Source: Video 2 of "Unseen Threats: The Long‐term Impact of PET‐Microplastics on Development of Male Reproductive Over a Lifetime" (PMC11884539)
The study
The authors feed male C57BL/6N mice PET microplastics, made by grinding plastic water bottles, at 5 mg per week from 5 to 34 weeks of age. They then compare the testes, epididymis and sperm with those of control mice (CON).

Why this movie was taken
It is one of six videos (S1-S6) used to compare sperm movement in CON and PET mice. The first frame is labelled "PET (2)", so this is taken to be a sample from the microplastic-fed group, probably the second one; what the number means is not stated. Sperm, described elsewhere in the paper as coming from the cauda epididymis, are filmed in brightfield, unstained, with no fluorescent marker. Single panel. A 10× or 40× objective was used; which one is not given. The printed scale bar is 30 µm, but it looks hard to reconcile with the usual length of mouse sperm, so treat it with care. Frame interval and real duration are not given, and many frames are repeats.

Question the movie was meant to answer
How do sperm from a microplastic-fed mouse move, compared with sperm from control mice?

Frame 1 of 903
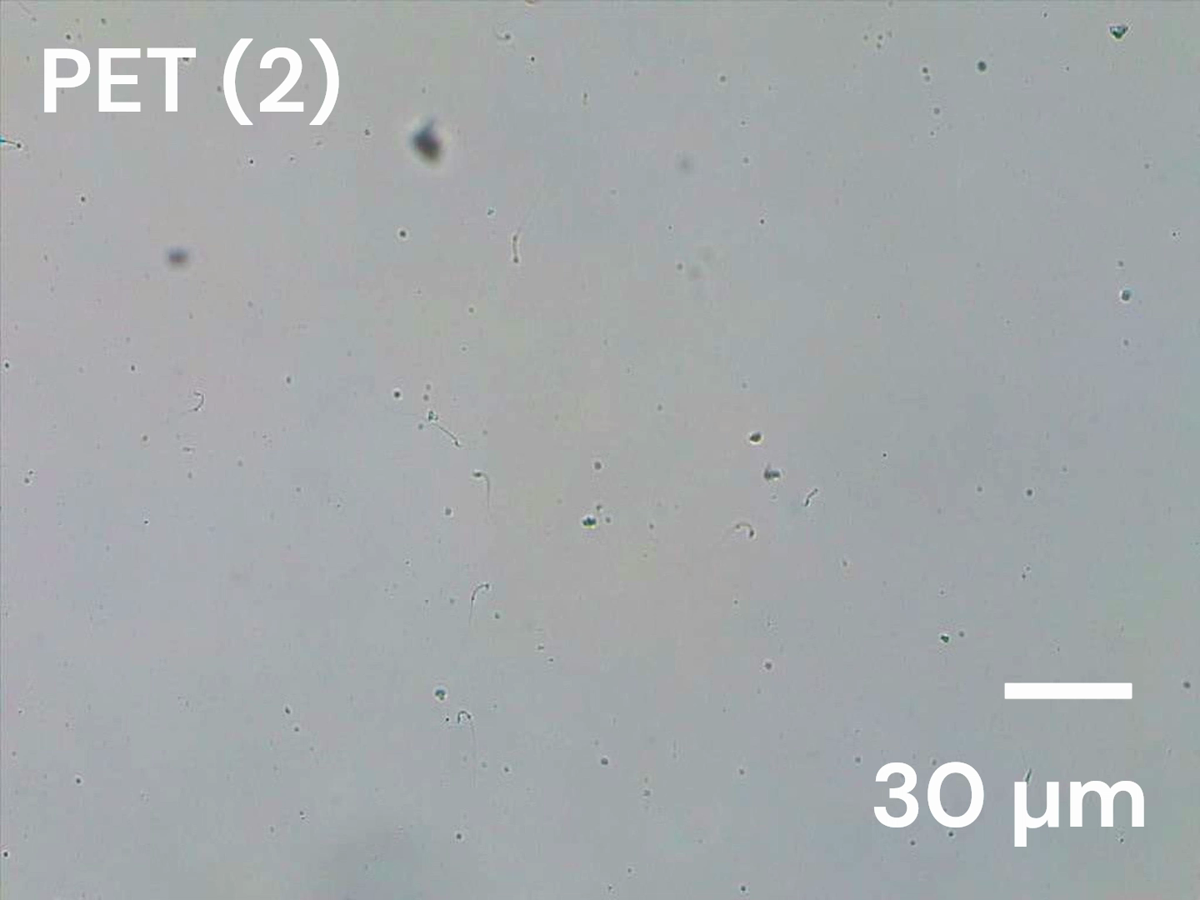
These are mature sperm, probably released from the cauda epididymis of a microplastic-fed mouse. A mouse sperm has a hooked head carrying condensed DNA and the acrosome, a midpiece wrapped in mitochondria, and a long, thin principal piece. Dynein motors slide the microtubules of the axoneme against one another, and alternating activity across it bends the tail into travelling waves. ATP comes from glycolysis along the principal piece and respiration in the midpiece, while bicarbonate and calcium tune the beat through cAMP and CatSper channels. Cauda sperm have acquired the capacity to swim and normally become active on dilution into medium. The movie asks whether these sperm beat and progress as control sperm do.

Here the sperm are sparse: about ten are recognisable, well separated, among many small bodies that could be shed droplets, cell fragments or debris and cannot be identified as plastic. Several sperm are curved, and one low in the field folds into a hairpin with a faint tail trailing from it. A curve may be a beat caught mid-stroke or a fixed bend, so motility cannot yet be judged. Sparseness may simply reflect dilution. Against the printed bar the hairpin sperm and its visible tail come to only about 25 µm, roughly a fifth of the usual 120 µm, so the bar is probably wrong and I would not derive speeds from it.

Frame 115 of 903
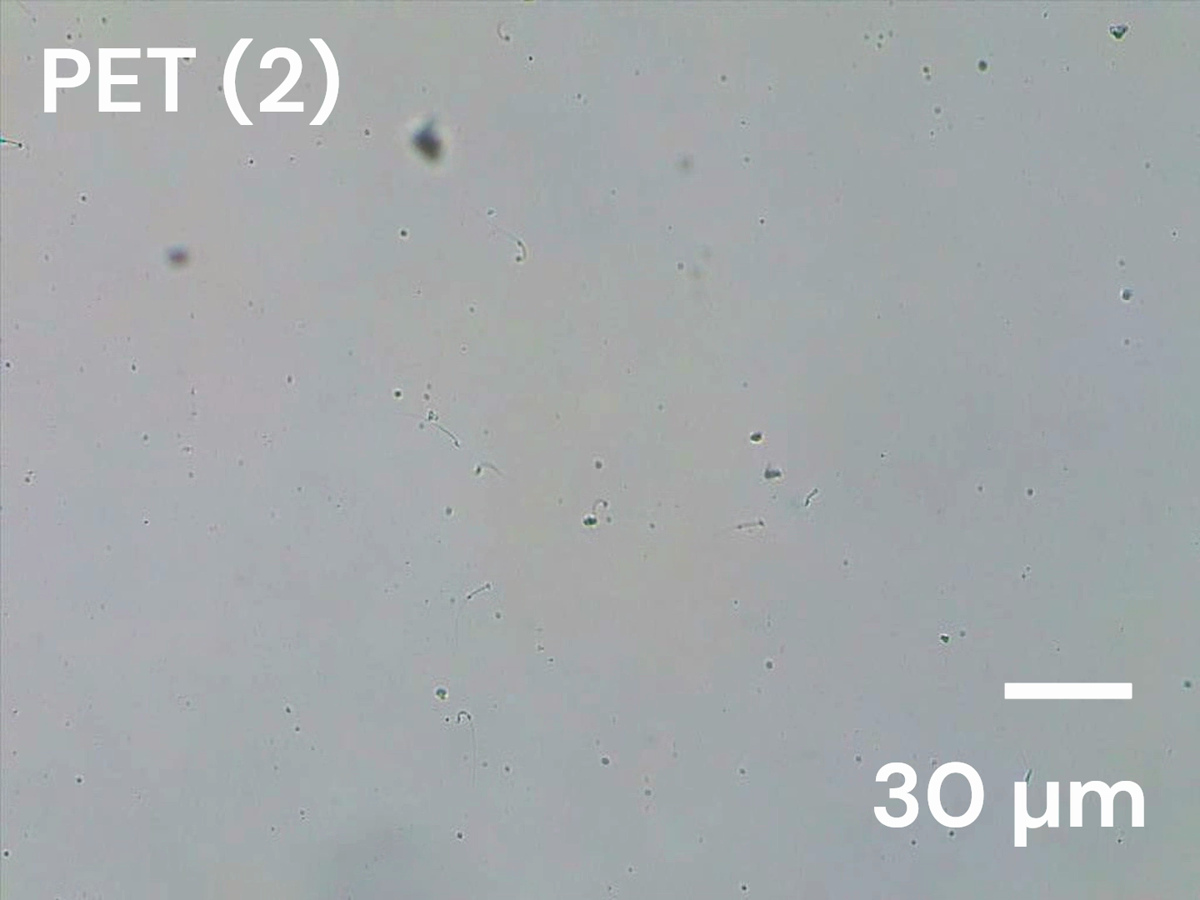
Several of these sperm are alive and beating, but none clearly swims away from its place. The sperm left of centre, below the small debris cluster, keeps its dark head at one spot while its tail swings down, out to the side and up, and the whole shaft turns by about 50 degrees around that head. The one near the central-right debris switches repeatedly between an arch, a hook and a nearly straight form, and a faint shaft beats from a dot beside the central debris, probably another head-held sperm. Because the surrounding particles barely move, flow cannot explain this, so dynein must be bending these axonemes with available ATP.

Others differ: the upper sperm goes once from straight to hooked, its faint tail sweeping from one side to the other, then keeps the hook, suggesting a very slow or intermittent beat. The hairpin sperm and the straight one beside the small debris cluster do not change, so the hairpin looks like a fixed bend rather than a stroke.

Beating without progress probably means heads stuck to the glass, as often happens with mouse sperm in chambers (PMC4354980), or weak, asymmetric beating. Only the control movies can tell whether PET contributes.

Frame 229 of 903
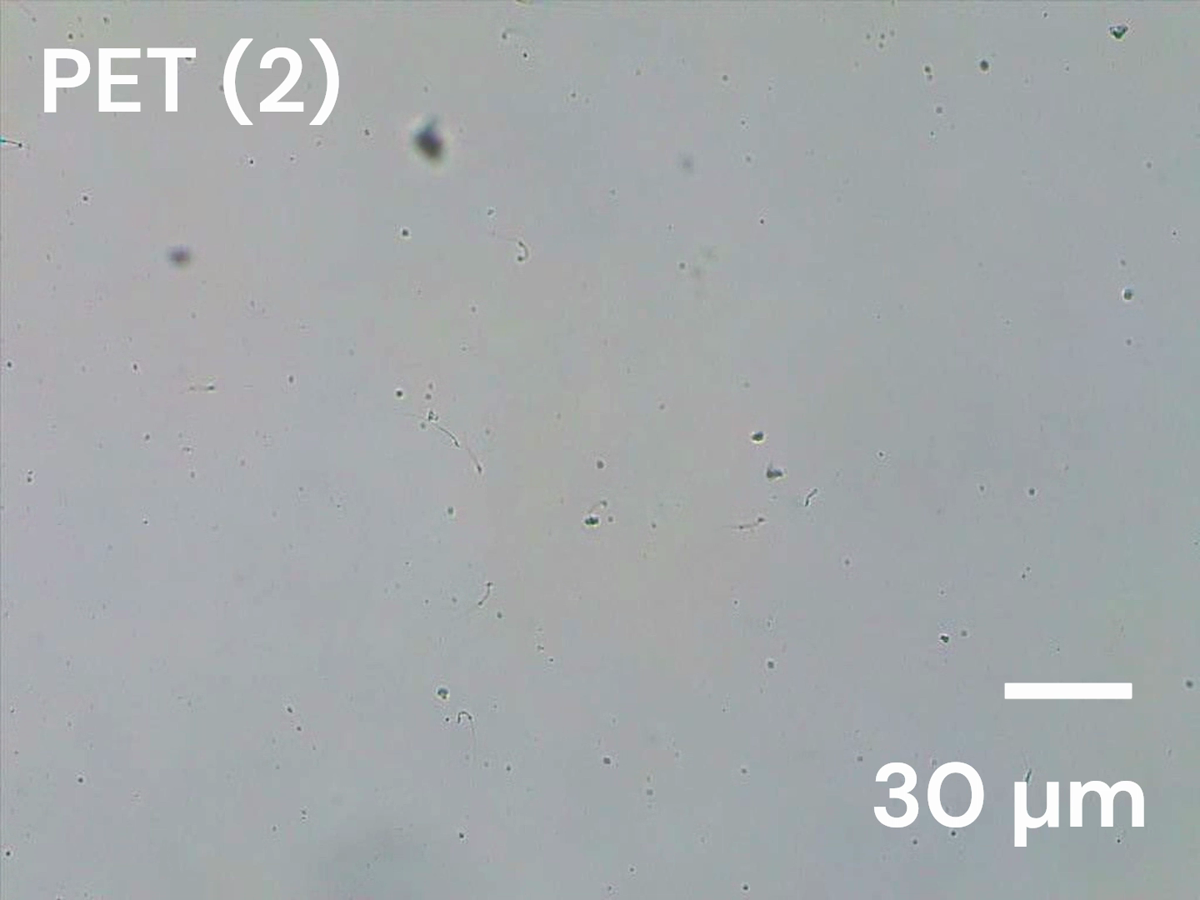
The motile sperm keep spending ATP on bending, and one of them now begins to gain ground. The isolated sperm to the left of the debris cluster goes from a faint upright line through hooks, slanted rods and arches to nearly level, while its dark front end shifts by about half its visible length (the head and midpiece, roughly 30 µm in a mouse sperm). It had pivoted on one spot before, so it probably came free of a loose attachment, as tethered mouse sperm can (PMC4354980). Its changes from faint to distinct probably mean that it rolls or tilts through focus as it beats.

The sperm just below the cluster keeps its dark head in place while its shaft turns by roughly another 60 degrees, ending pointed up toward its straight neighbour, so the cell is spinning around a held head. The sperm farther below bends around a fixed head, and the hairpin and straight sperm remain unchanged, strengthening the case for fixed, inactive tails.

Vigour is mixed. Counted in movie frames, a beat takes about 26 frames in the sperm below the cluster and about 50 in the next one down; without the frame interval these cannot be turned into hertz.

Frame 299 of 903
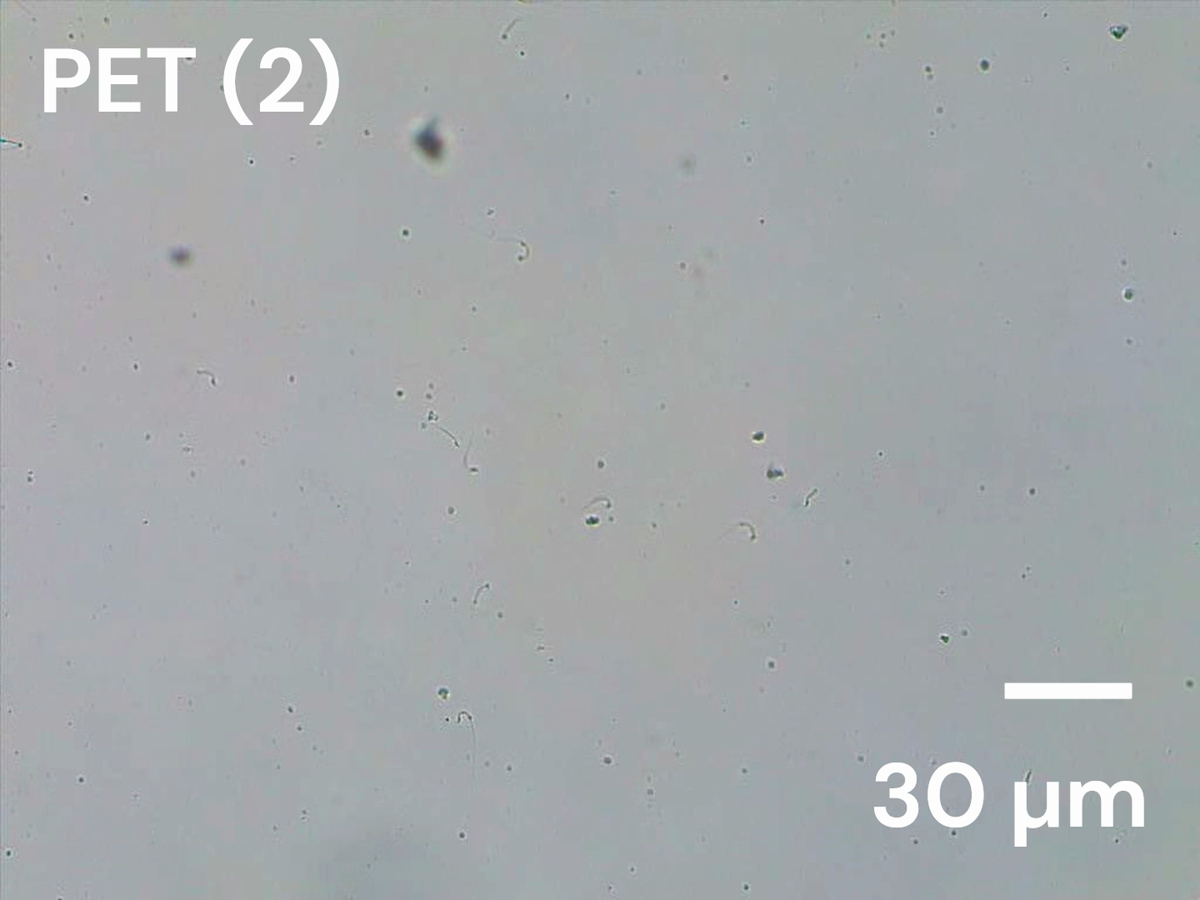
The beating sperm still bend strongly for little progress. The isolated left sperm passes from nearly level to a slanted rod, a foreshortened speck, an arch, a slanted rod and then a hook, while its front end creeps on by about a third of its visible length. The speck probably means that the midpiece tipped or rolled out of the focal plane. Its neighbour below the debris cluster keeps swinging and curling around its dark head, turning a further 50 degrees in the same direction as before, and the central-right sperm goes from nearly flat to a deep arch with a faint tail behind.

That faint tail suggests that the distinct part of each sperm is mostly head and midpiece, with the thin principal piece barely visible. If so, the arches are largely midpiece bends, and the wave farther along the tail is missed.

The upper sperm keeps its hook, but its faint tail settles slowly from slanted toward level, so a very slow beat fits better than a stalled axoneme. The hairpin stays fixed. Axonemes in the active cells therefore have ATP; whether tethering or poor wave propagation blocks progress remains open.

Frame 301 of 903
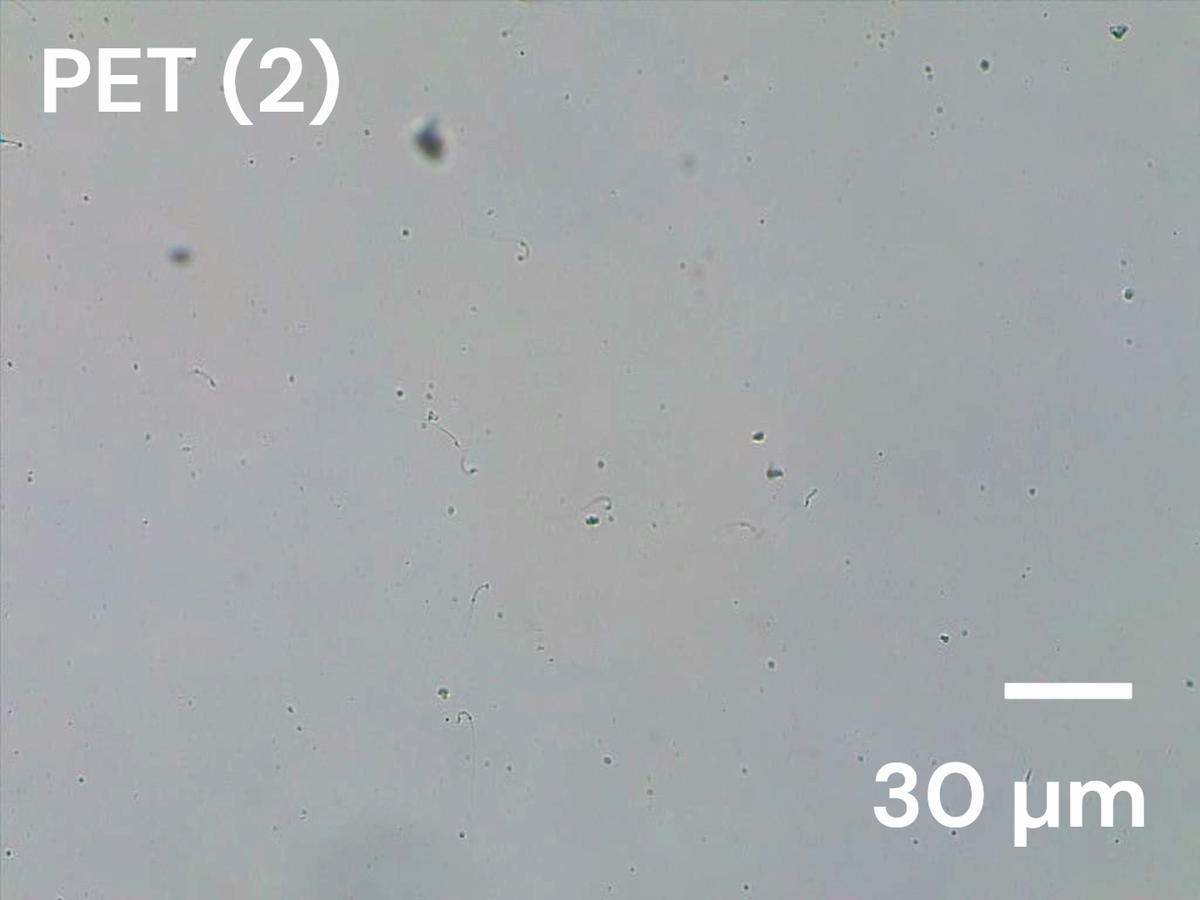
The active sperm advance their beats by only a small fraction of a cycle in this short step, while their heads stay put. The isolated left sperm repeats its arch about every 20 frames, so its opening from a hook into a slanted, gently curved rod is a fast part of a much longer cycle. The sperm below the debris cluster, with a beat of about 26 frames, keeps its dark head in place as its thin shaft goes from nearly upright to a tight curl, which favours a head held to the glass. The central-right sperm flattens from a distinct arch and fades, probably by rolling or tilting out of focus.

The upper sperm and the hairpin do not change over this same step. Both still trail a long, faint tail, which supports reading their hooks as bends near the head and midpiece, with the principal piece barely resolved. So brief a step cannot separate a fixed axoneme from a very slow beat.

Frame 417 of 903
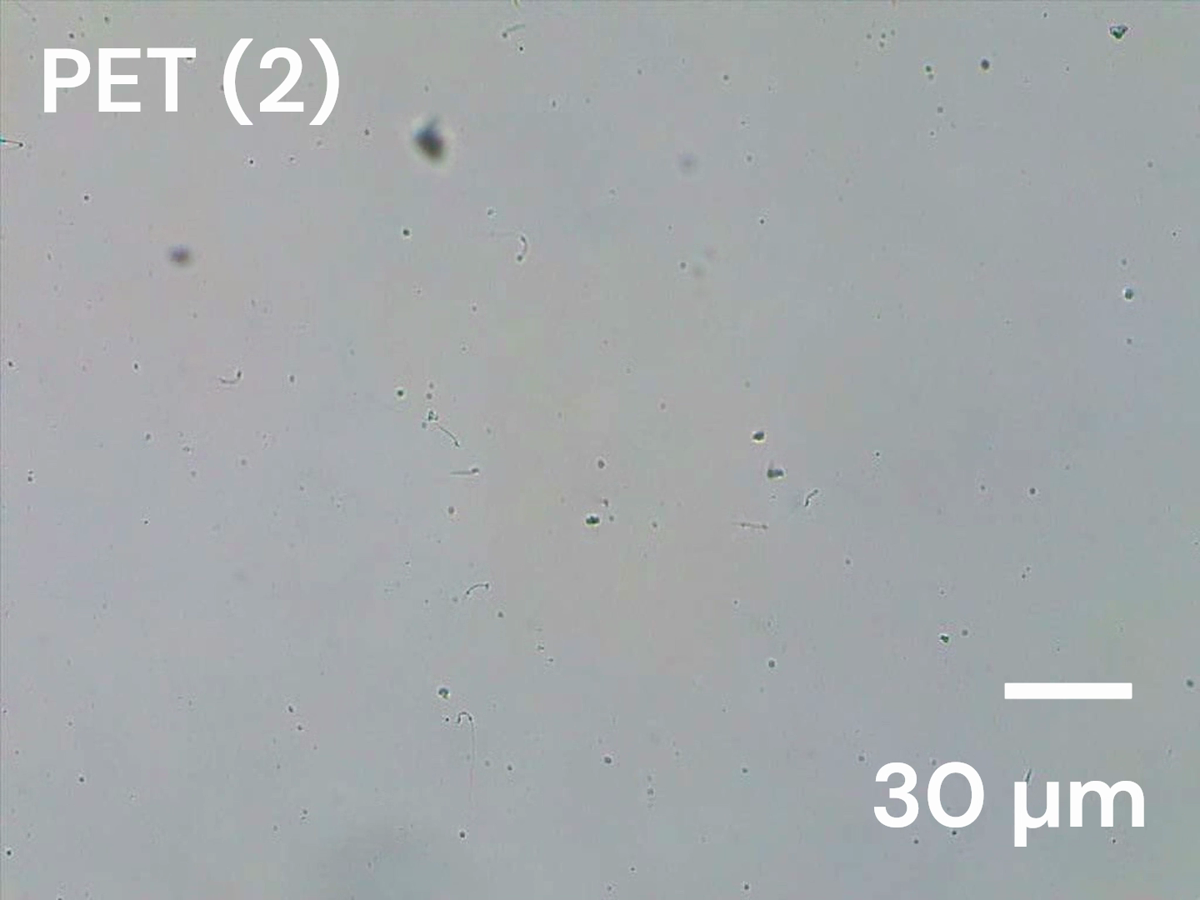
The isolated left sperm is now clearly gaining ground. It passes from a slanted rod through arches and straight rods to a hook open on the opposite side, while its front end advances by a little under its own visible length. Nearby particles drift far less, so flow is unlikely. Bends to both sides suggest that dynein activity alternates across the axoneme, or that the cell rolled; progress remains poor for about six beats of bending, perhaps because of weak wave propagation or drag near the glass.

Its neighbour below the debris cluster swings and curls around its dark end while its shaft turns another 50 degrees or so in the same direction as before. This is how a head-tethered sperm spins when its beat is stronger on one side (PMC4354980). The sperm farther below swings its shaft around a steady front end, so tethering fits both. The upper sperm's hook opens slightly, as a slow beat would. The hairpin stays fixed.

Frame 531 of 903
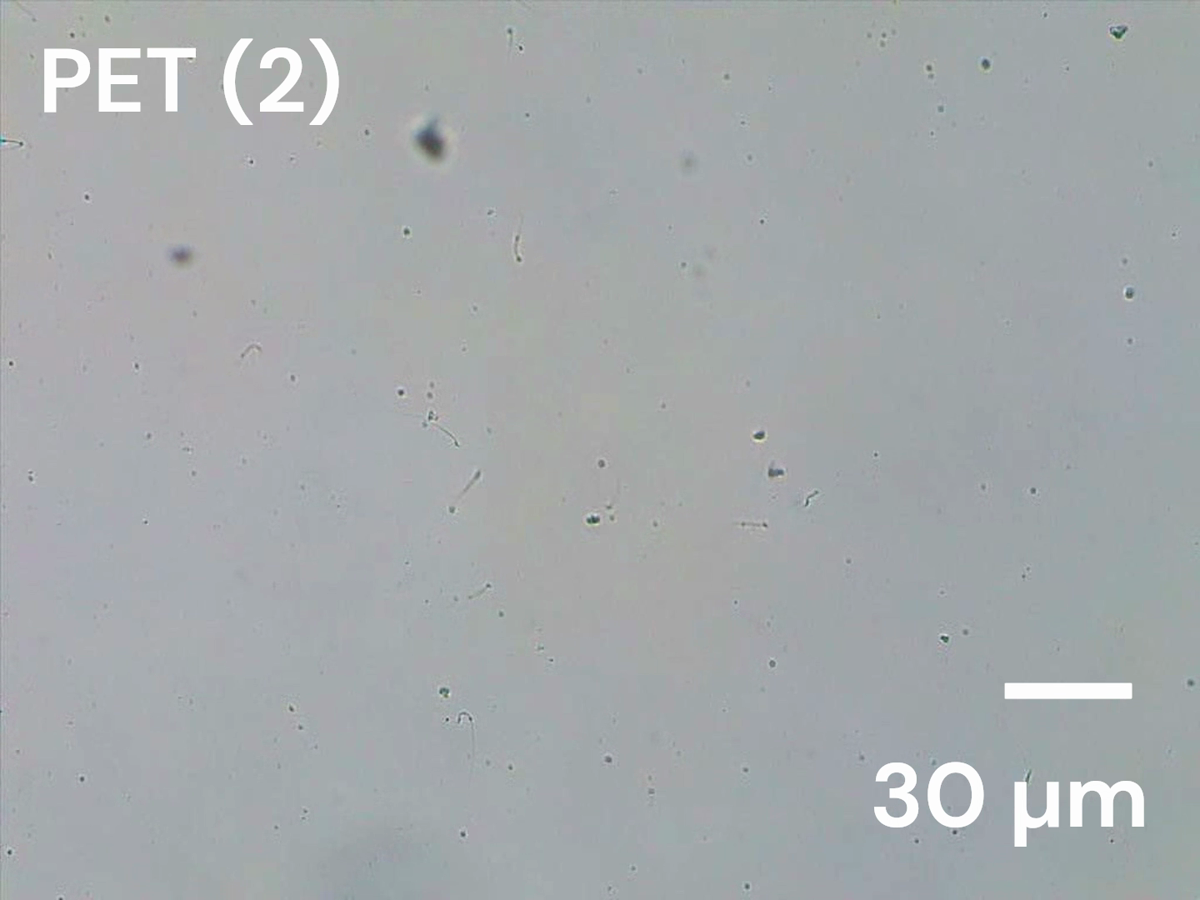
The isolated left sperm is swimming slowly, since it again advances by about two thirds of its own visible length in the direction it was already moving, while nearby particles hardly shift. Along the way its bend reverses repeatedly, from hook to slanted rod to arch and back through a hook to an arch. This fits dynein activity alternating between the two sides of the axoneme, although rolling could mimic some reversals. So much bending for so little advance still suggests inefficient thrust or drag near the glass.

The upper sperm shows that its axoneme works: its hook opens to nearly upright, and its faint tail moves from the side to above the body, almost the shape it had at the start. It has taken about 500 frames to return there, against 20 to 50 frames per beat in its active neighbours.

The sperm below the debris cluster swings from level to steeply slanted around its dark end, so tethering still fits. The central-right sperm arches and flattens without leaving its place. The hairpin does not change. A small dark body near the upper sperm also moves by about one sperm length, against the drift of the other particles, but it shows no tail and cannot be called a sperm.

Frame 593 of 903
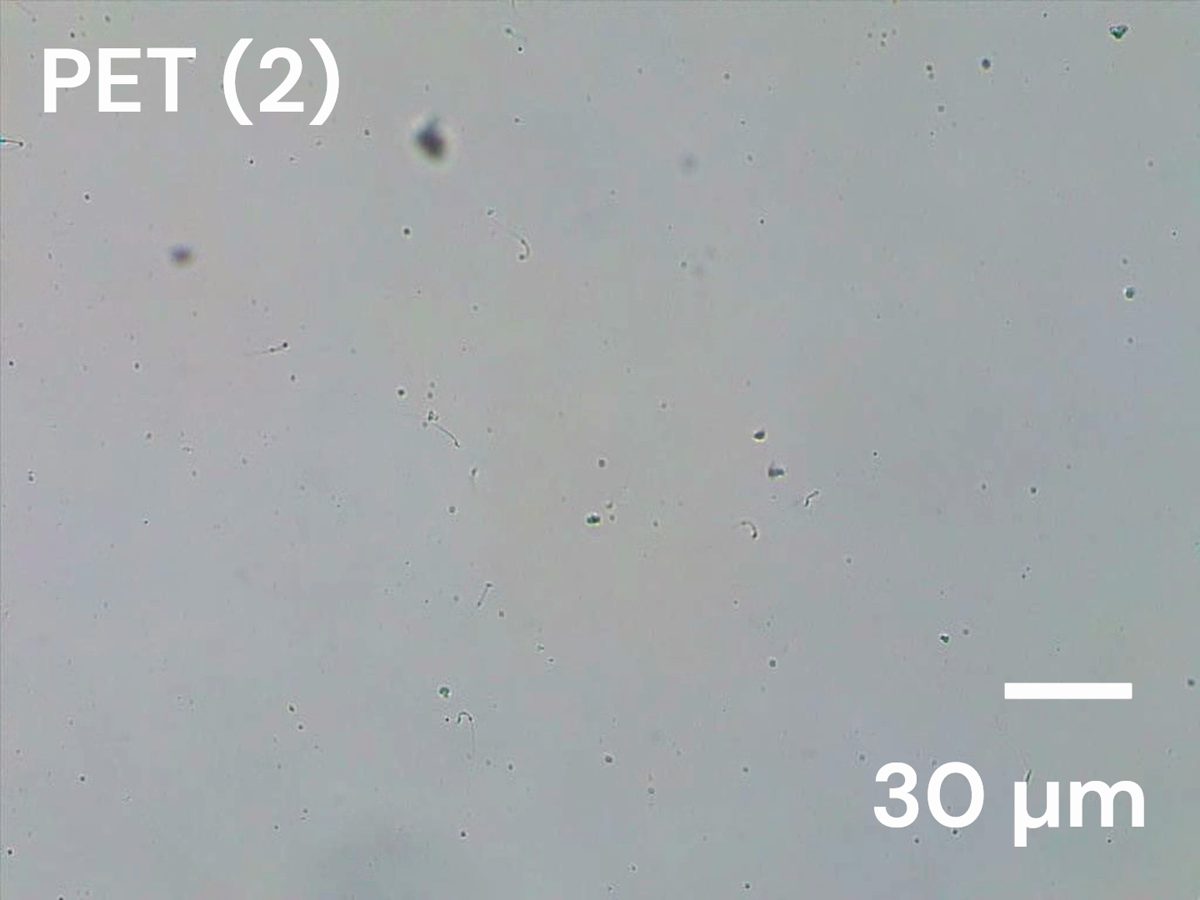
The isolated left sperm keeps making slow headway, and its direction is now clearer: a dark front end, probably the head, leads along an almost straight path pointing roughly toward the upper sperm, with a faint tail trailing behind. It advances by a little under its own visible length again, in about three beats, while bending from arch to rod to an oppositely open hook and back to a rod, so dynein is producing net thrust, though little for so much bending.

The upper sperm straightens, then folds back into a hook with its tail swung to the side, just as it did near the start. The slow opening and quicker refolding make one very asymmetric cycle, which could reflect poor switching between opposing dynein sets, but attachment could also contribute.

Below the cluster, the dot at the sperm's lower end stays behind as the shaft curls away, so it is a separate particle; the upper end is the more likely anchor. The next sperm down pivots around its head, and the central-right one arches in place, both consistent with tethering. The hairpin stays fixed.

